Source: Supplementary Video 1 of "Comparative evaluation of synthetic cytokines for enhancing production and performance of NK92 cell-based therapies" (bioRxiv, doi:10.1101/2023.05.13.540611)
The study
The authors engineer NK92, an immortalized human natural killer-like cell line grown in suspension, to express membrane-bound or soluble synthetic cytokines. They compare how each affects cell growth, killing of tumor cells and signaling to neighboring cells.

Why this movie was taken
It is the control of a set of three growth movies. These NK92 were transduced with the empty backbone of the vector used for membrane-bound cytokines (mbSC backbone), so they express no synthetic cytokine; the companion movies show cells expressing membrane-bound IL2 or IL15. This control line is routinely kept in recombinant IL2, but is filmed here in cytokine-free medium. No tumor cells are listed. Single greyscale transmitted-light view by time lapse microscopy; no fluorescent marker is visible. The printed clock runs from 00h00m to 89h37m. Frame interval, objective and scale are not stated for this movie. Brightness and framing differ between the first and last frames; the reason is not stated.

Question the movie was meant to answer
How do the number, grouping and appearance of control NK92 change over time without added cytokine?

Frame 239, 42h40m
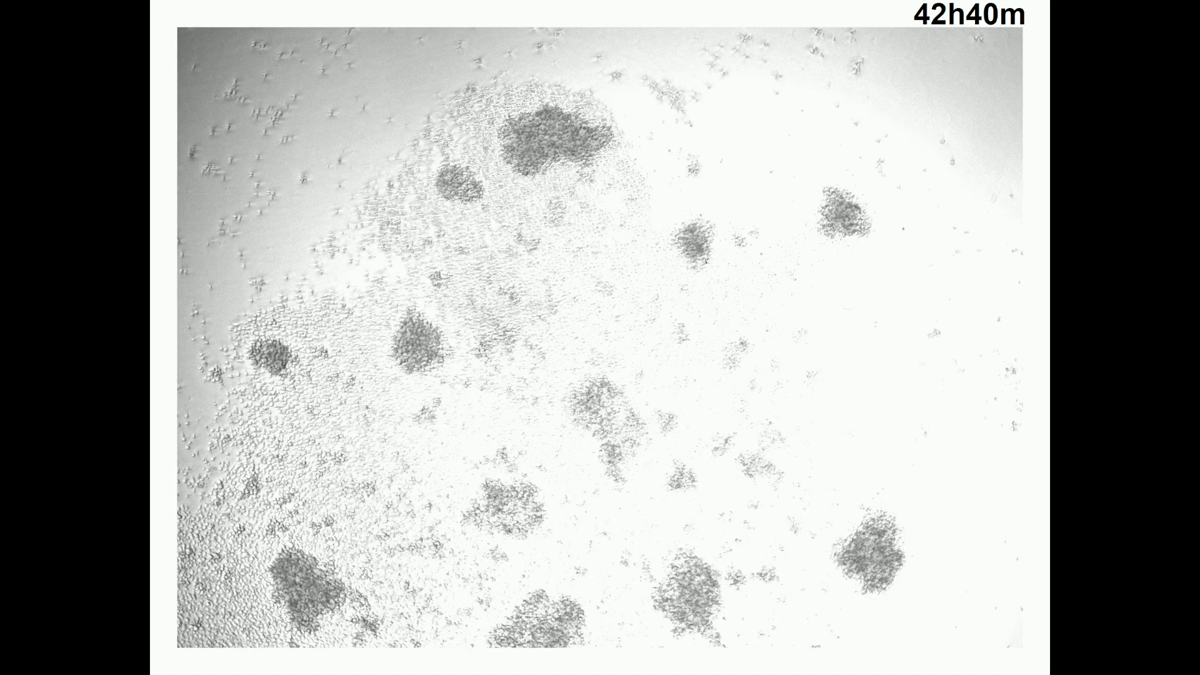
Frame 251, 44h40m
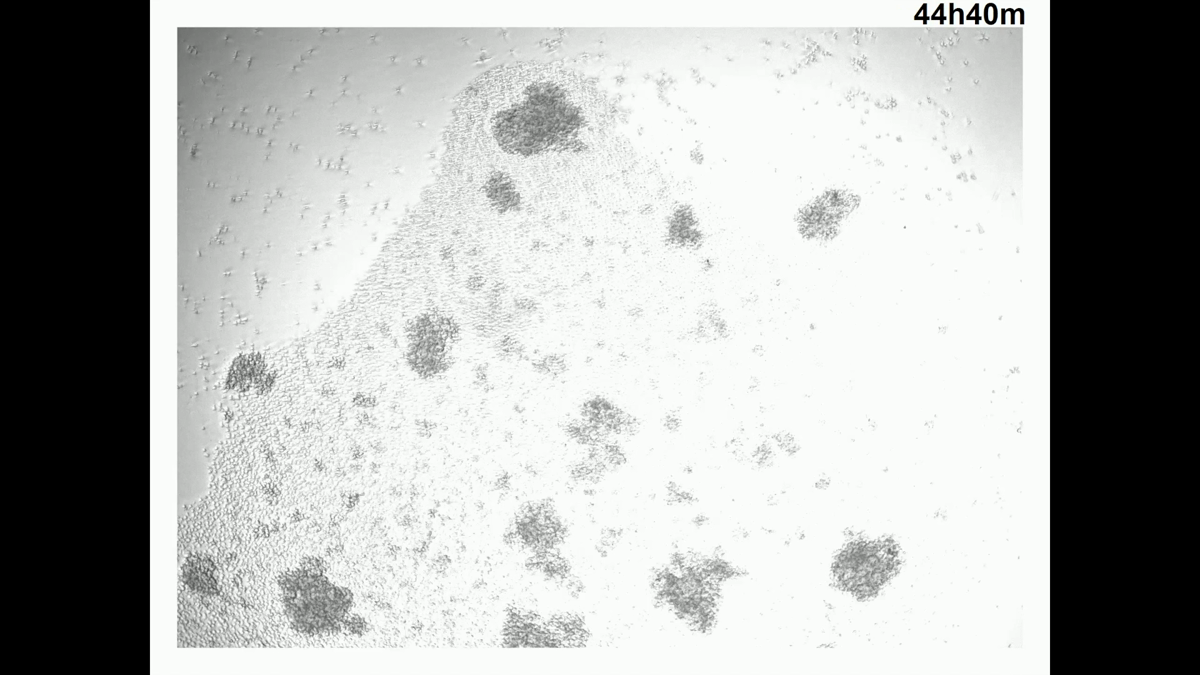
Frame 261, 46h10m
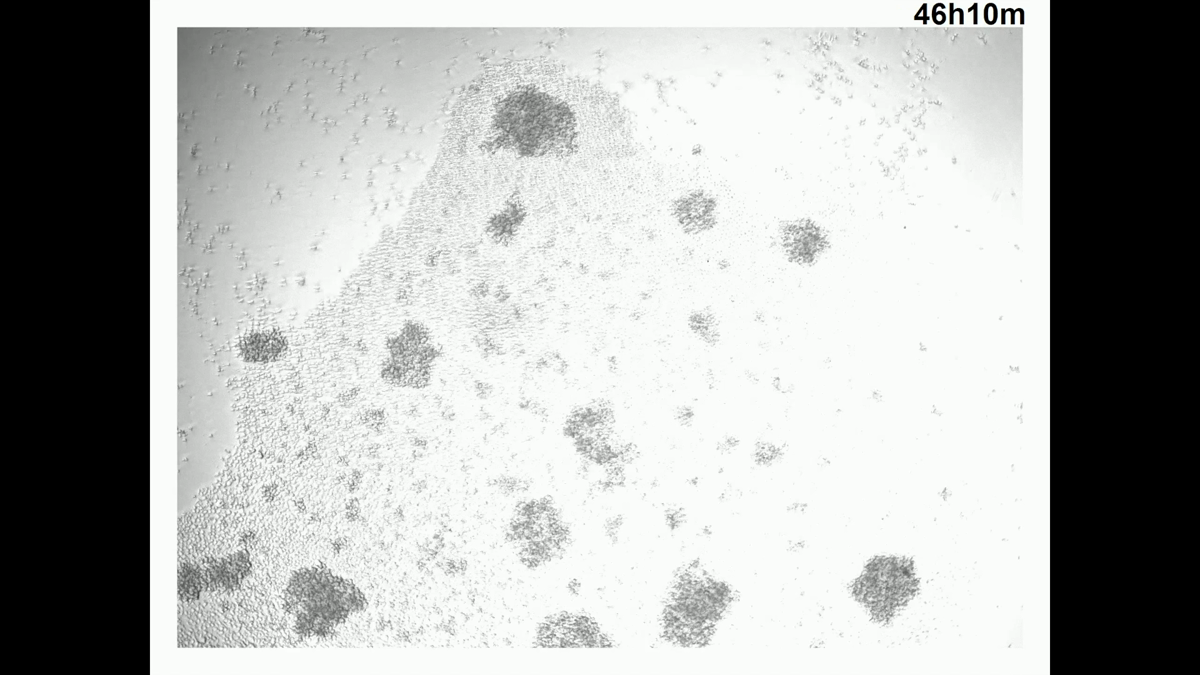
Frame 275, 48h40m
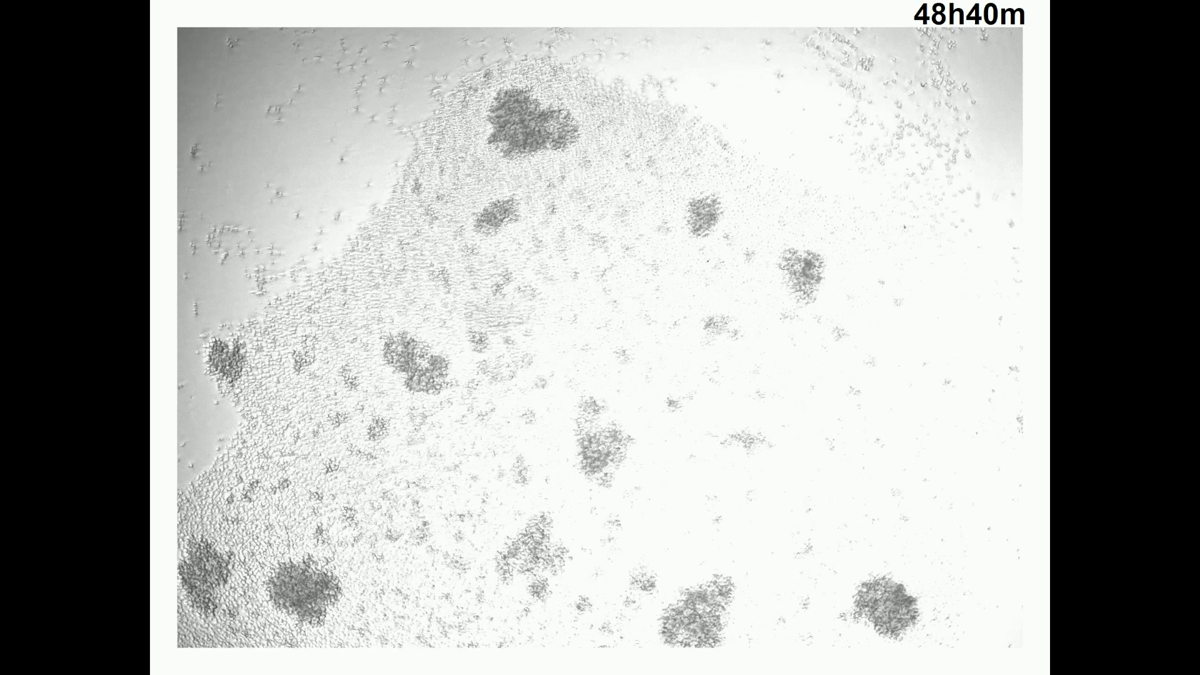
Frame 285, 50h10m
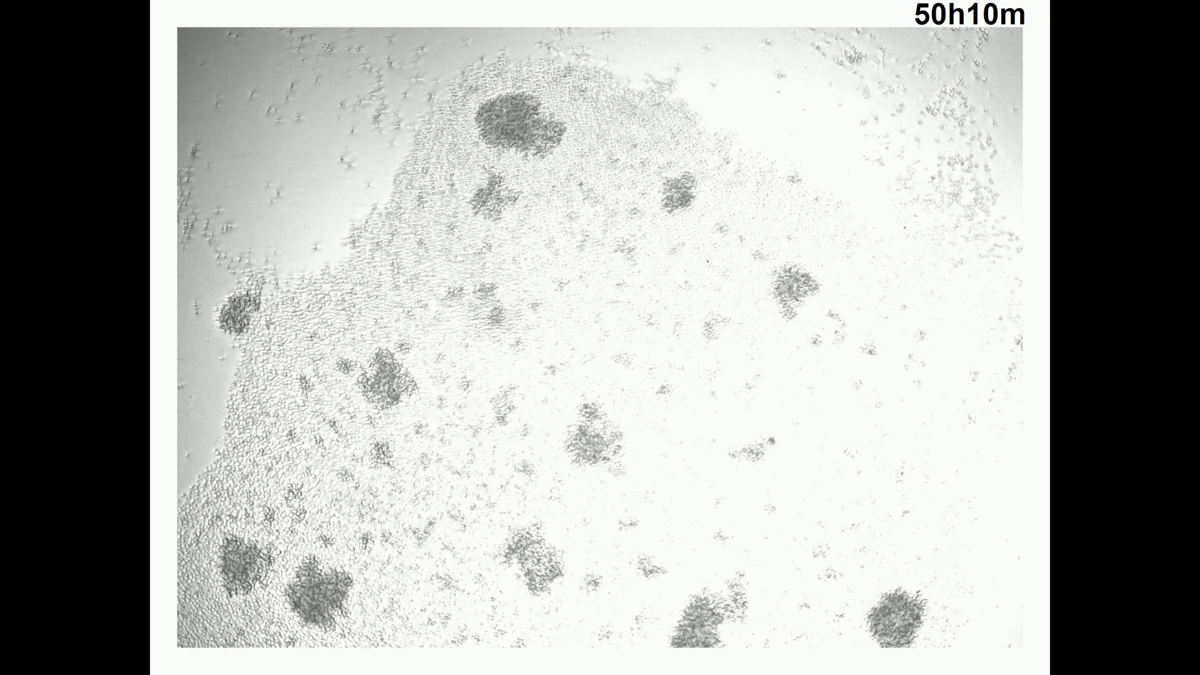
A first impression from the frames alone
The loose-cell sheet behaves like one mobile body: its border goes from concave between aggregates to a smooth convex dome, and both flanks draw in. Seen: the ragged upper-left margin at 42h40m becomes sharp and smooth by 44h40m. From about 46h to 60h the border sags inward between the top aggregate and an aggregate at the left margin, which lie near its corners. By 66h40m the left-margin aggregate lies just outside, and the border between is a convex arc. Loose cells and small clumps that reached the right side at 56h to 66h have largely gone from there by 69h to 72h, leaving a dome bare on both sides. Immobile floor chains outside do not follow. Inference: weak cell-cell attraction could give the sheet an effective edge tension, with larger aggregates pinning or pulling its margin. Convergent flow or a curved well floor could also collect weakly attached cells. The notes mostly treat the left border; the concave-to-convex change and the loss on the right suggest whole-sheet rearrangement. Overexposure on the right weakens that half of the claim.

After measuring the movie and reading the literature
Loose NK92 cells gather into a dome
In one dying control culture, the patch of loose NK92 cells really does round up, clear from the right side and move together with its clumps, but much of the inner right-side clearing falls in a one-hour imaging gap and the movie cannot tell cells pulling on each other from slow currents sweeping them.

What cannot be done comes first: beads, killed cells, tilt or adhesion block would decide the cause, and none can be run on these files. The dome itself is seen in 1 of 3 growth movies.

As control NK92 decline without cytokine, segmented aggregate area falls from 32,291 to 6,282 px between 43h and 87h, and the paper's live counts approach zero by day 4 (Fig. 3B). A close-packed monolayer with a sharp edge remains.

The shape change is real. The upper-left concavity deficit falls from 0.11-0.18 at 44-59h to 0.02-0.04 at 84-89h, unevenly, and later than the first reader's 66h40. The right flank clears: its far strip holds 0.34 dark area at 52.7h and 0.012 after 73h. Floor debris outside does not move: 6 of 6 usable patches show zero shift across the 66h40-67h37 imaging gap, an imposed shift is recovered, and brightness is unchanged. This corrects my own earlier doubt about the debris.

"Mobile body" is supported as description. Border speed and aggregate drift agree in sign in 19 of 23 two-hour windows (rho 0.68), and both turn outward in 3 of 3 windows after 82h. That reversal contradicts "both flanks draw in" as a lasting trend and steady contraction as its cause, but joint movement fits a cohesive sheet as well as cells carried by fluid. Aggregates show no measurable convergence.

Part of the change coincides with the imaging gap. In the main well, the change across it exceeds all 30 ordinary steps of similar length, and 76% of the inner-right loss lies there; only 34% of the far-right loss does. I tested whether sister wells share it: they do not stand out (6 of 30 ordinary steps at least as large in mbIL2, 3 of 30 in mbIL15). A plate-wide disturbance is therefore unsupported, and a local one is inferred from one well.

Isolated aggregates drifting over apparently bare floor gave only 2 candidates, both where overexposure could hide cells.

I lean to passive group transport of weakly held cells (50%), over edge tension (25%), active migration (15%) and simple loss (7%). The mbIL15 well also has a sharp sheet edge that retreats late, so a moving edge is not confined to the starved control. The paper prints the dome as a still but does not discuss it. The nearest paper opened, PMC3422298, concerns adherent epithelial cells; what is new here is only a description of one well's border.

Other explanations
(a) Cell-cell attraction with edge tension, pinned by aggregates (about 25%). For: close-packed sheet with sharp edge, concave between two aggregates, low final concavity, border and aggregates move together (19 of 23 windows). Against: border moves out again after 82h; the inner-right change is concentrated in one gap. Not excluded.
(b) Active migration of surviving cells (about 15%). For: cells rearrange within 30 min beside static debris. Against: low live counts by day 4; stirring also decorrelates.
(c) Loss by death and detachment alone (about 7%): explains falling amount, not the sharp edge or its later outward move.
(d) Saturation, framing or light artefact (under 3%): the strip showed abundant cells before with the same clipping; no shift or light change. Thin cells at the clipped right could still be missed.

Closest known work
Nearest opened: PMC3422298 (passages read): epithelial cells group through transient contacts and migration, and the authors removed non-adherent cells so that drifting cells would not count. Same: adhesion versus transport as causes of grouping. Differs: adherent cells, no sheet border. Seen only as abstract openings, not opened: PMC11285874 (aggregates spreading as a monolayer, tissue surface tension) and PMC5490010 (line tension at cell tunnels). Left as new: only the description of this border in one NK92 well. My searches found no paper on passive redistribution of loose cells in wells; that part rests on general culture knowledge. An incomplete paper identifier in my earlier version was an error and is withdrawn.

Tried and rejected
Plate-wide disturbance at the gap: claimed earlier from selected regions, rejected by a blind 20-tile test (0 of 2 sister wells outlying). Isolated aggregates crossing bare floor as proof of transport: weakened; the ring-texture tracker found 2 mobile candidates on the upper/right side (103 px, 42.7-51.2h; 60 px, 59.7-65.7h), both in the clipped region where thin cells may be hidden, and it did not confirm the top-left one at 68-71h. Framing shift: rejected. Saturation as sole cause of the right-side loss: rejected. Tile flow mapping failed inside the sheet. Early masks, border tracers and chord sag were unreliable. Aggregate convergence: none detected.

